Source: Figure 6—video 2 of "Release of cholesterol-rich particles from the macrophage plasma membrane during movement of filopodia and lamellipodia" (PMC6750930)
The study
The authors use live-cell imaging, electron microscopy and other methods to ask how cultured mouse macrophages come to leave very small (about 30-nm) particles on the surface around them, and what those particles contain.

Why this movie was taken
Focal adhesions link the actin cytoskeleton inside a cell to the substrate, and focal adhesion kinase (FAK) is important for their disassembly. Here mouse peritoneal macrophages on a glass-bottom dish were kept in medium containing a FAK inhibitor (2 µM); the label in the frames reads "FAK inhibitor". Companion movies show vehicle (DMSO) alone, cells loaded with acetylated LDL, and loaded cells with the inhibitor. Single greyscale panel; no fluorescent marker is described for this movie. The particles themselves were imaged separately by electron microscopy. One image every 5 min for 30 h; the methods describe live imaging with a 20× objective at 37°C and 5% CO2. No clock or scale bar is visible in the frames supplied.

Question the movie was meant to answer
How do the macrophages and their cell edges (filopodia and lamellipodia) behave over time in the presence of the FAK inhibitor?

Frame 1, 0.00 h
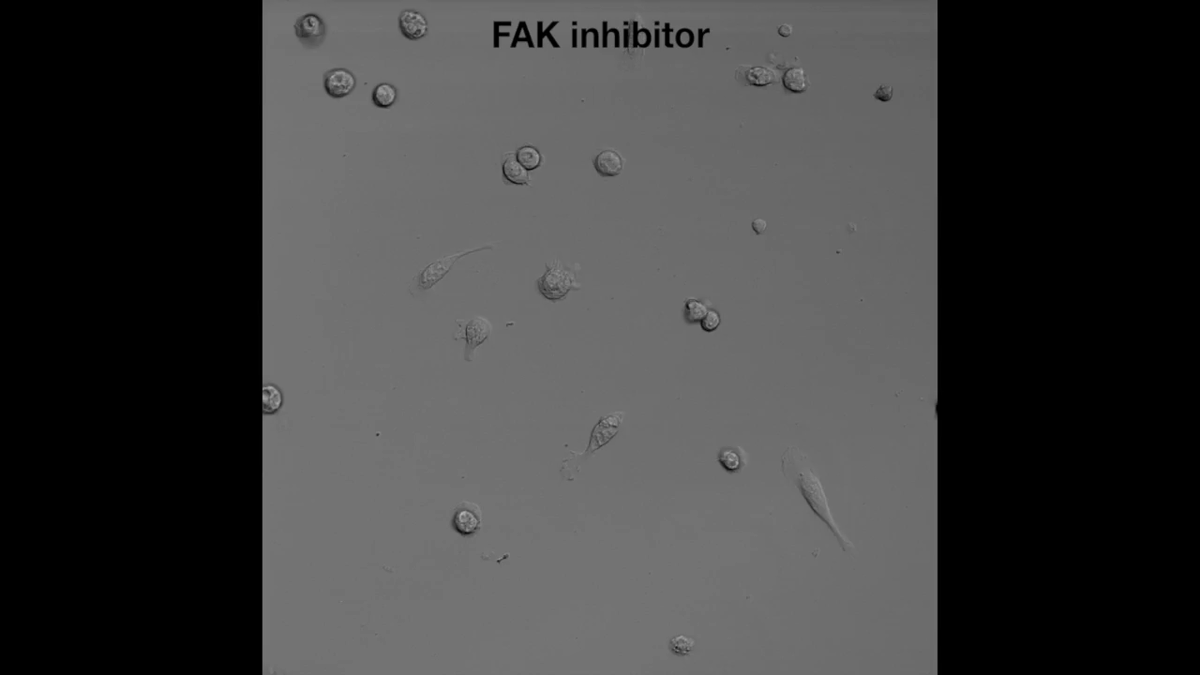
These are mouse peritoneal macrophages on glass, sparse enough that most contact only the substrate, so what their edges do mainly reflects their own cytoskeleton and adhesions. In a crawling macrophage, Arp2/3-driven branched actin pushes out thin lamellipodia and bundled actin extends filopodia. Integrins tie that actin to the substrate, while myosin II contraction and adhesion turnover let the rear follow. FAK, with its partner Src, promotes that turnover, so cells in the inhibitor might be expected to keep extending their edges yet struggle to let go of them. The movie can test this through edge and tail behaviour; focal adhesions and the 30-nm particles are not visible here.

At the start the population is mixed. Many cells are round and refractile, some with only a thin skirt of lamella, so they are probably weakly spread. A few are polarized: one has a broad, flat fan at one end and a tapering process at the other, and another joins its body by a narrow stalk to a thin, ragged patch of membrane. That patch could be a poorly released rear or an exploring front; a single frame cannot give direction, nor show that the drug caused these shapes. The smallest round cells may be other peritoneal leukocytes or dying cells.

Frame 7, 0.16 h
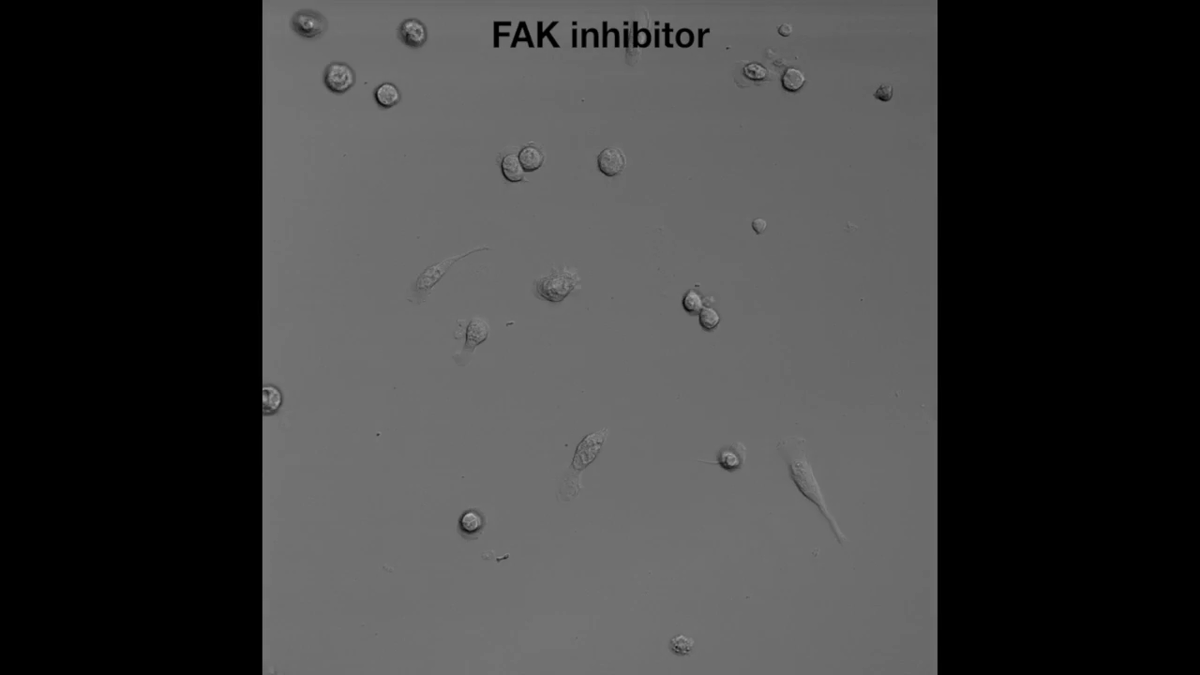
The polarized macrophages are crawling in the inhibitor, so blocking FAK has not stopped the basic cycle of protrusion, traction and rear release over these ten minutes. The ragged patch that was ambiguous earlier now reads as an exploring front: it spreads and moves ahead, the narrow stalk widens, and the cell body follows into it while the opposite tip also comes forward. Actin polymerization probably drives the front and myosin contraction the body, but neither is labelled. The large fan-shaped cell also advances fan-first, and its tapered tail shortens its lag only slightly by moving with it.

Release is uneven, though. A slender cell pushes out a lamella while its long tail tip stays almost fixed, and a neighbour broadens its lower process into a lamella while a ragged side patch holds its place. One rounded cell extends a thin, straight process without moving its body, more like a filopodium than a retraction fibre. Without the vehicle movie, slow release cannot be credited to the drug.

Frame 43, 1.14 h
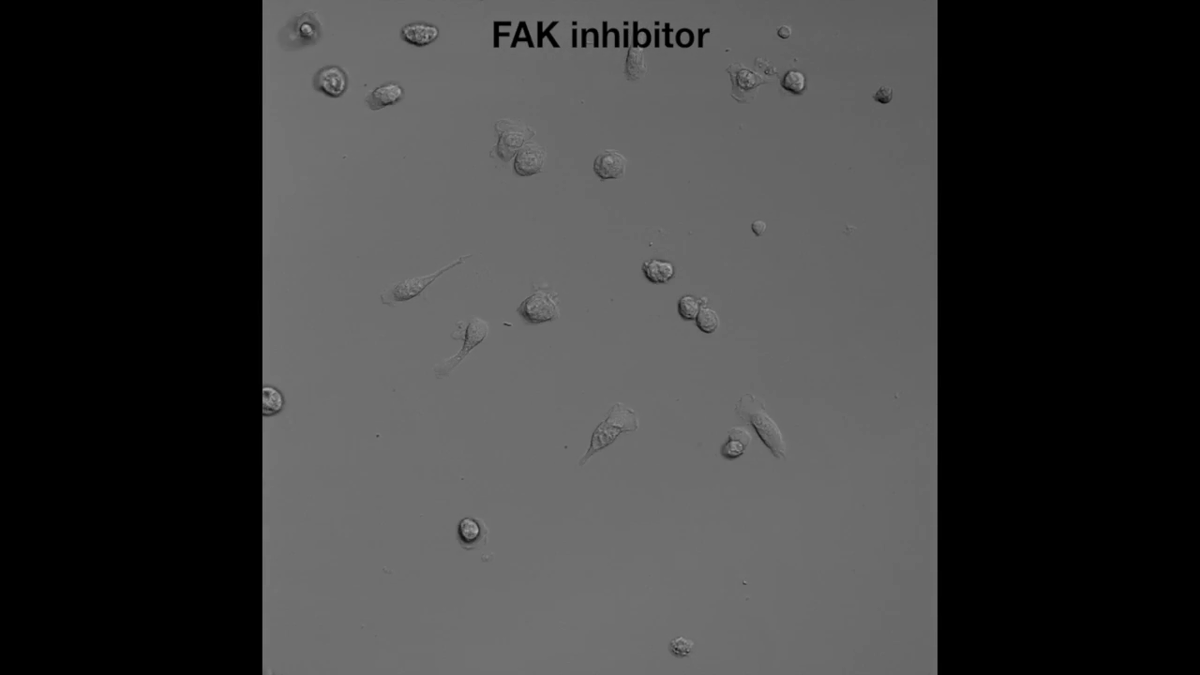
Macrophages in the inhibitor can still detach their rears and even swap front for rear. The cell with the ragged patch loses that protrusion within about ten minutes, extends a thin process from the opposite end, and builds it into a broad fan while the old front narrows into a tail. The patch was therefore only a short-lived front, not a committed direction. The reversal probably reflects a new site of Rac-driven actin assembly, with contraction at the old front, though neither is labelled.

The large fan-shaped cell keeps its polarity and draws in its long tail steadily, so the slight shortening seen earlier was only the beginning. The slender cell's tail instead holds for roughly 40 minutes, then slides forward: its adhesions release late rather than never. Its neighbour lengthens its lower process while its body and side patch stay put. Several rounder cells spread or elongate, suggesting attachment continues. Residual FAK activity, Pyk2 or podosome-based adhesion could sustain this turnover.

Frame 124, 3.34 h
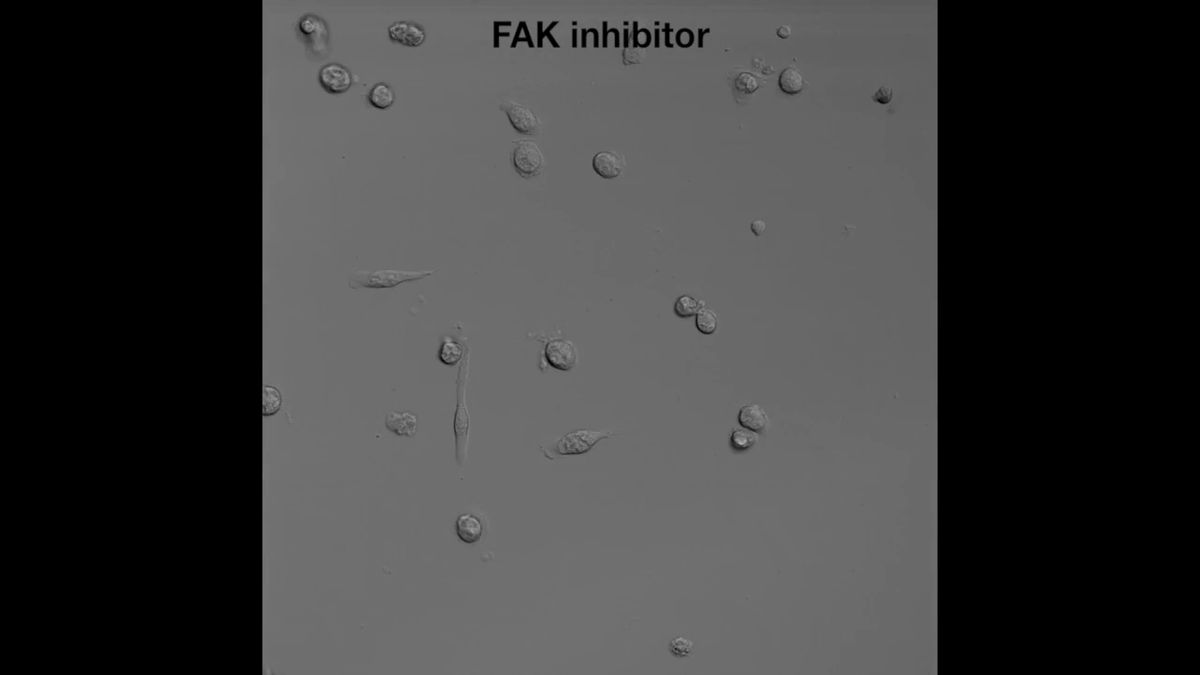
Macrophages in the inhibitor keep crawling and can rebuild their polarity, but protrusion and rear release are poorly matched. An isolated fan-shaped cell collapses its fan by 1.52 h, and by 1.88 h its former tail bears a broad lamella. The body moves toward that new front until about 2.23 h, then almost stalls, while the new rear's tip holds and slips only slightly. Actin assembly has probably switched ends faster than the old adhesions let go.

The slender cell's tail holds again for about an hour, then slides after 2.23 h, which supports late release. Its neighbour stretches between two anchored ends, and between 2.99 and 3.34 h its body slides down the process, leaving a long trailing arm. Polarity is not permanent: another fan-shaped cell, beside a small round one, withdraws both ends and rounds up. Round cells also appear in new places abruptly, probably drifting while loosely attached rather than crawling.

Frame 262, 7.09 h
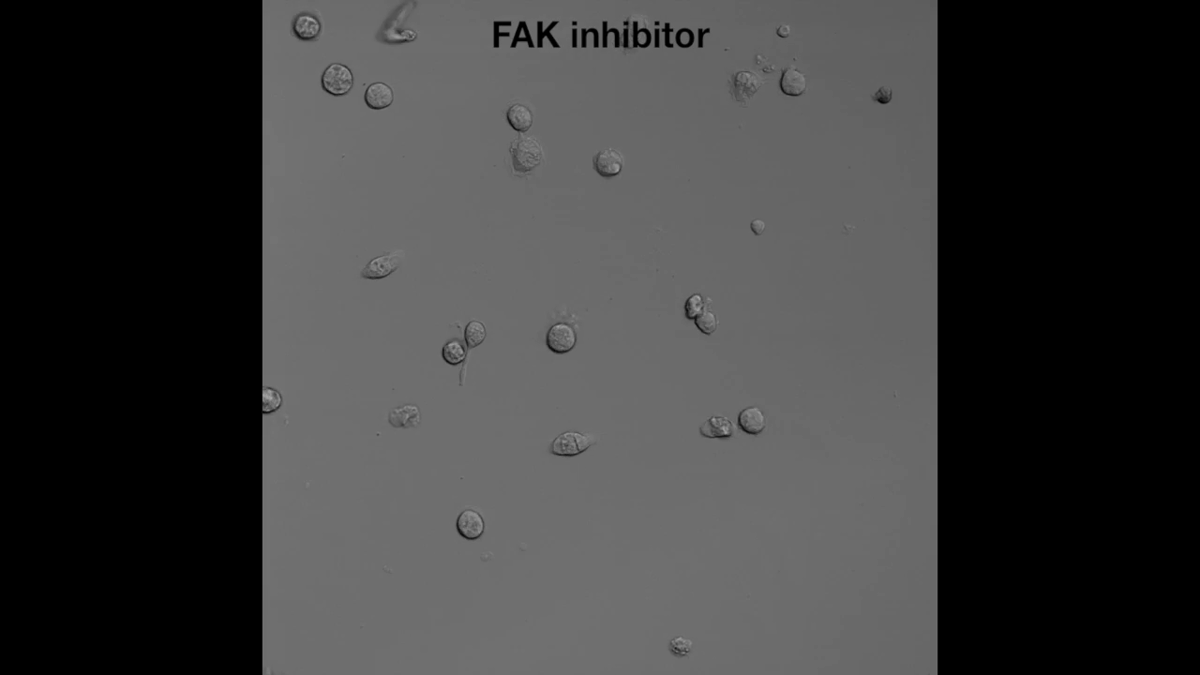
Contraction now outpaces protrusion in many macrophages, so several that were elongated draw in and become compact. The cell stretched between two anchors shows this best. By 4.59 h its body has run back up the long upper arm and rounded beside its neighbour, so that arm was still a load-bearing anchor rather than the trailing rear I described. The lower process stays attached, then shortens steadily until about 6.5 h and hardly at all afterwards. Myosin-driven tension probably moves the body quickly, while the lower adhesions give way bit by bit.

Another elongated cell pulls in its tail by 4.59 h and later extends a small lamella there. The fan-shaped cell beside the small round one stays rounded, and the cell with ragged side patches rounds up as they dwindle, whether withdrawn or partly left behind.

Motility persists: one member of a touching pair spreads and crawls clear. A blebby, elongated cell instead loses most of its hold: one small lumpy end stays sharp while the rest repeatedly swings out of focus, so it is probably tethered at that end and swaying in the medium. Adhesions therefore still release, but the drug's contribution needs the vehicle movie.

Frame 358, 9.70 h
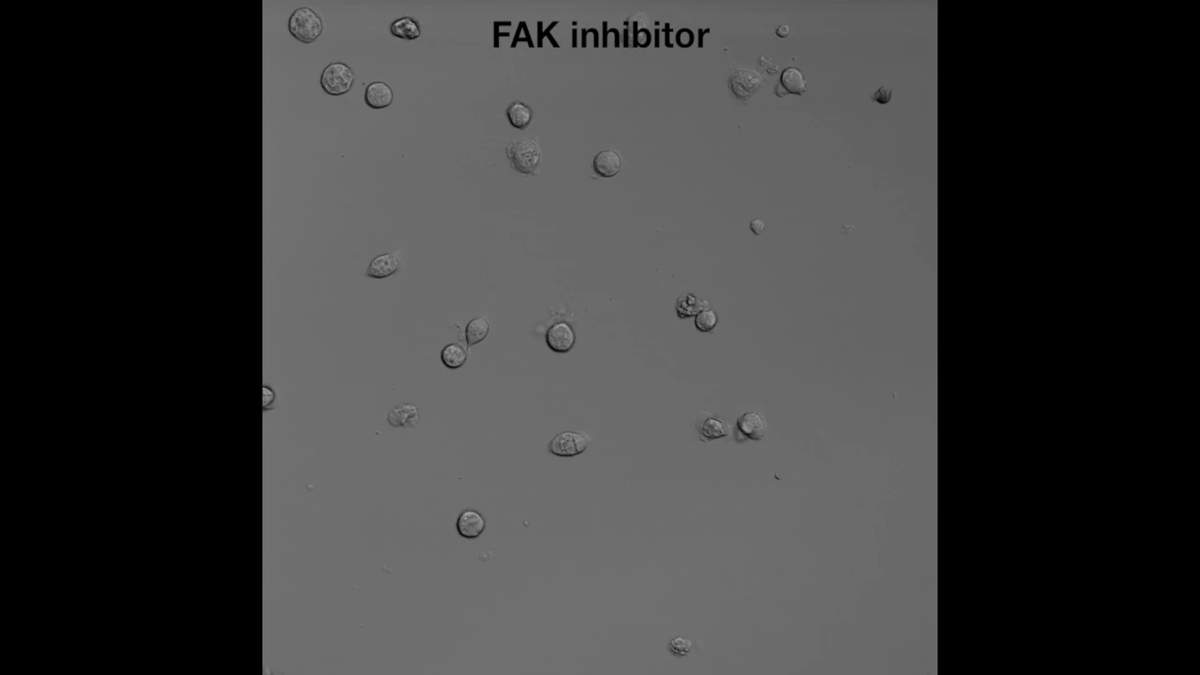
Protrusion continues in the inhibitor, but most macrophages now turn it into little net movement and stay compact. The anchored lower process finally gives way, in stages: it looks short and ragged for a moment at 7.53 h, is drawn out again by 7.6 h, and still reaches well past the rounded neighbour at 8.26 h. It then shrinks within about half an hour to a short tapered stub, which stays against the neighbour to 9.70 h. Contraction probably overcame the distal adhesions one after another, leaving a second attachment near the neighbour. A faint strand beyond the process at 7.53 h is probably passing debris, since the process itself is intact afterwards.

The blebby cell near the field's edge still swings on its one attached end at 7.4 h, comes back into focus as a lumpy body by 7.6 h, then contracts into a small, dark, refractile shape by 9.70 h, so its attachment is never rebuilt into a spread lamella. One cell keeps a lamella facing away from its neighbour, shifting only slightly toward it, and a few rounded cells put out small new skirts. In the touching pair, one partner becomes increasingly lumpy, perhaps by blebbing or vacuolation. Whether that signals damage, or relates to the drug, is unresolved.

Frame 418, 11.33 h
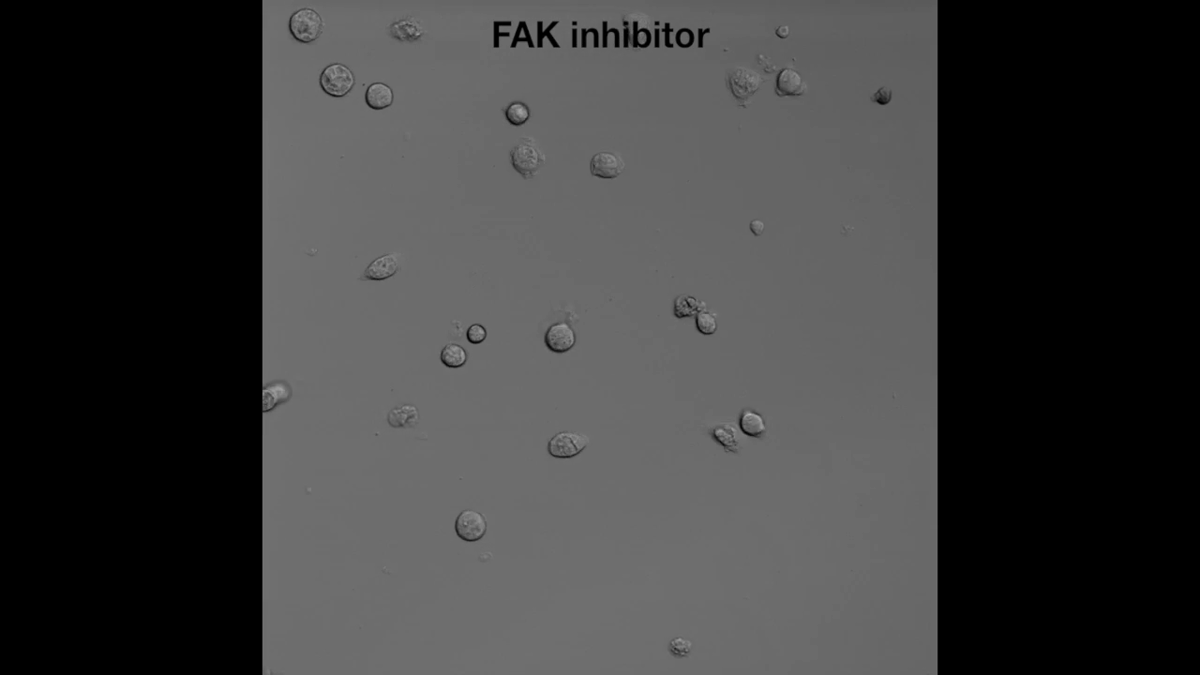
Two macrophages now appear to be dying rather than changing how they crawl. The cell that kept a tapered stub against its rounded neighbour is still smooth at 10.33 h, then blebs from 10.38 h as the stub disappears. By about 10.76 h the blebs merge back, and by 11.06 h it is a small, smooth, refractile sphere that does not re-spread. Bleb-then-shrink in about half an hour fits apoptosis, in which caspase-cleaved ROCK1 drives the contraction and blebbing (PMC8087448), though no death marker is present and contraction with detachment alone remains possible.

The second is the blebby cell that had swung on one attached end before contracting. It keeps its refractility until 10.87 h, loses about half of its contrast by 11.03 h, and is then flat, granular and still. That is too fast, and too free of any advancing edge, for spreading; its plasma membrane has probably ruptured.

Elsewhere protrusion is local and reversible. The smooth partner of the lumpy cell extends and withdraws a small lamella without leaving, while another cell becomes ragged and elongates beside its rounder neighbour. Most cells barely move. Whether inhibitor, isolation or long imaging causes the decline cannot be judged here.

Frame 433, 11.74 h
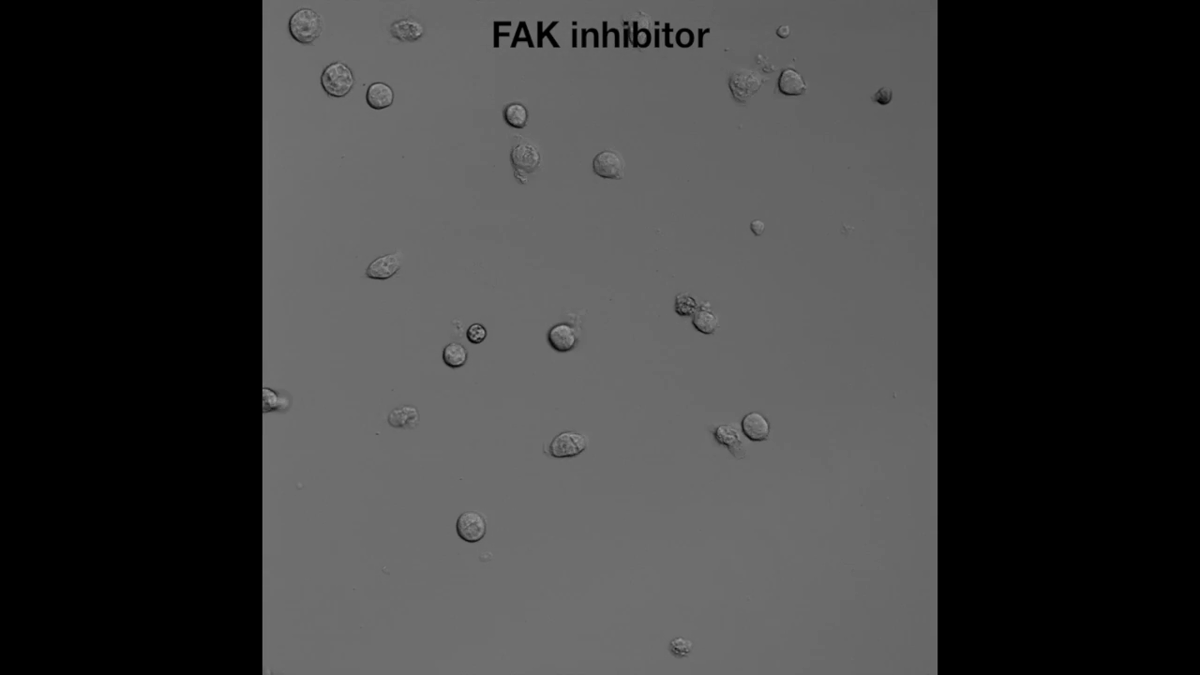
The small sphere that I take to be the earlier blebbing cell now changes inside: by 11.41 h its smooth interior holds several dark, rounded spots, which persist while it stays small and round. Fragmenting, condensed chromatin would fit apoptosis, but vacuoles or surface blebs could look similar without a DNA or death marker. Its round neighbour keeps its size and smooth outline, so the change is confined to one cell.

Living macrophages are still remodelling their edges within minutes, with little body movement. The flat cell with a ragged fringe becomes smoother by 11.52 h, throws out pointed projections by 11.68 h, then keeps mainly one lower protrusion at 11.74 h. Actin assembly probably restarts at several sites before one dominates. The ragged cell beside a rounder neighbour extends a lower process, while the lumpy cell's partner makes and withdraws a short one. An elongated cell draws in one pointed tip, so small attachments still release in the inhibitor.

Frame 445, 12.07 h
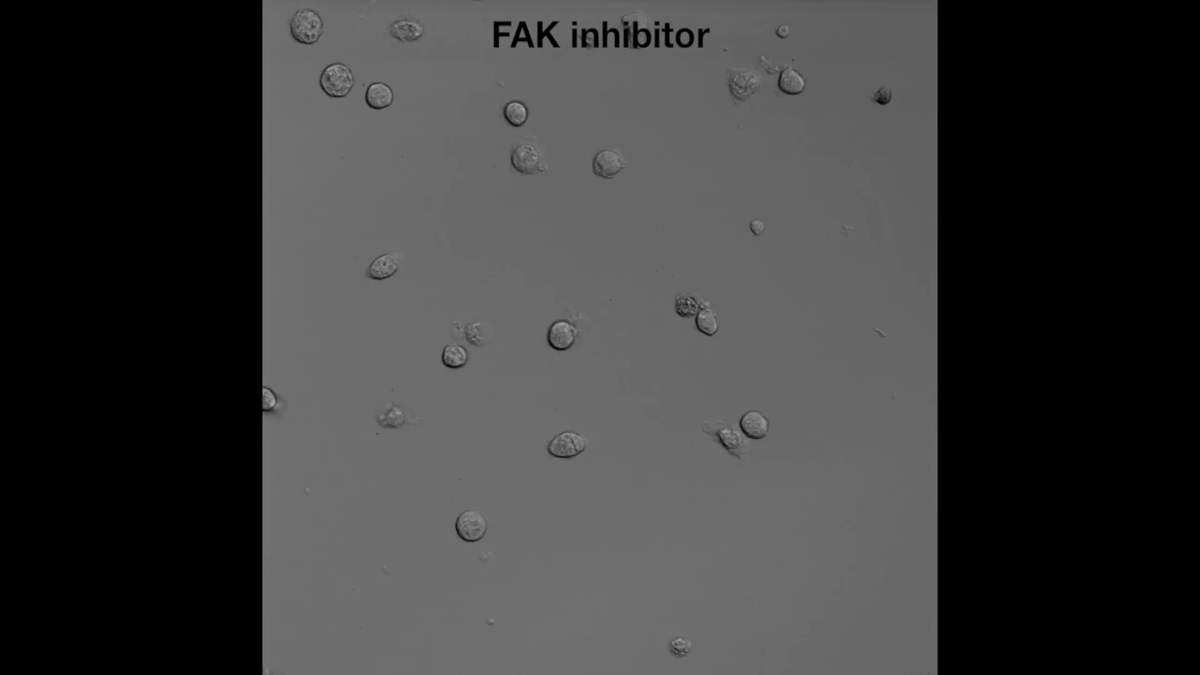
The small sphere beside the round neighbour now loses its integrity, which strengthens the case for death over contraction with detachment. It is compact and spotted through 11.90 h, bulges irregularly by 12.01 h, and by 12.07 h is a faint, granular remnant in the same place. Losing that much refractility within one frame interval fits rupture of the plasma membrane and escape of dense cytosol. Coming about an hour and a half after the blebbing, this is probably secondary necrosis of an uncleared apoptotic cell. The neighbour stays round and makes no visible attempt to engulf it.

The flat, ragged macrophage contradicts my suggestion that one protrusion comes to dominate: its lower process is largely gone by 11.90 h, and new ragged projections appear elsewhere by 12.01 and 12.07 h without moving the body. Actin assembly probably keeps switching sites. A separate flat, lobed cell, which had drifted in early and kept nearly the same outline for hours, abruptly shifts and shows thin strands at 12.07 h. With no protrusion beforehand, this is more likely a faint, loosely tethered or dead cell being jolted than one that has begun to crawl.

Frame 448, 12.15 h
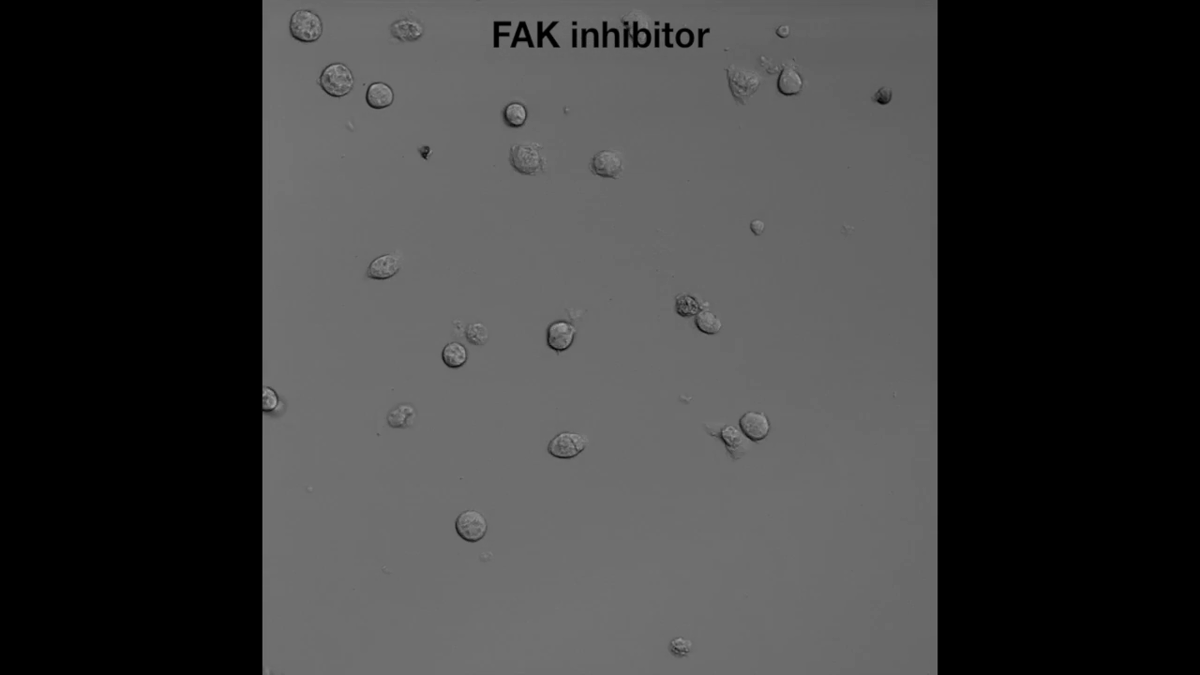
Most macrophages stay in place but rework their edges, so actin assembly continues in the inhibitor without driving much travel. Two neighbouring rounded cells now carry ragged fringes around much of their margins, one in place of a single side bulge. The flat, ragged cell again sends out pointed projections, including a lower one, which fits protrusion sites that keep switching. The ragged cell beside its rounder neighbour becomes more compact and keeps a small lower lamella, so contraction and partial release also continue.

The lobed cell settles back to nearly the outline and internal pattern it held before the jolt, slightly turned. A body that shifts as a whole and returns fits passive movement of a loosely tethered cell, perhaps a dead one, better than crawling, although a living, weakly attached cell is not excluded.

The granular remnant I attributed to rupture settles into a rounder, clearer outline but regains none of its refractility. It therefore looks like the collapsed ghost of a dead cell, not a flattened cell rounding up, since rounding would thicken it and bring the contrast back.

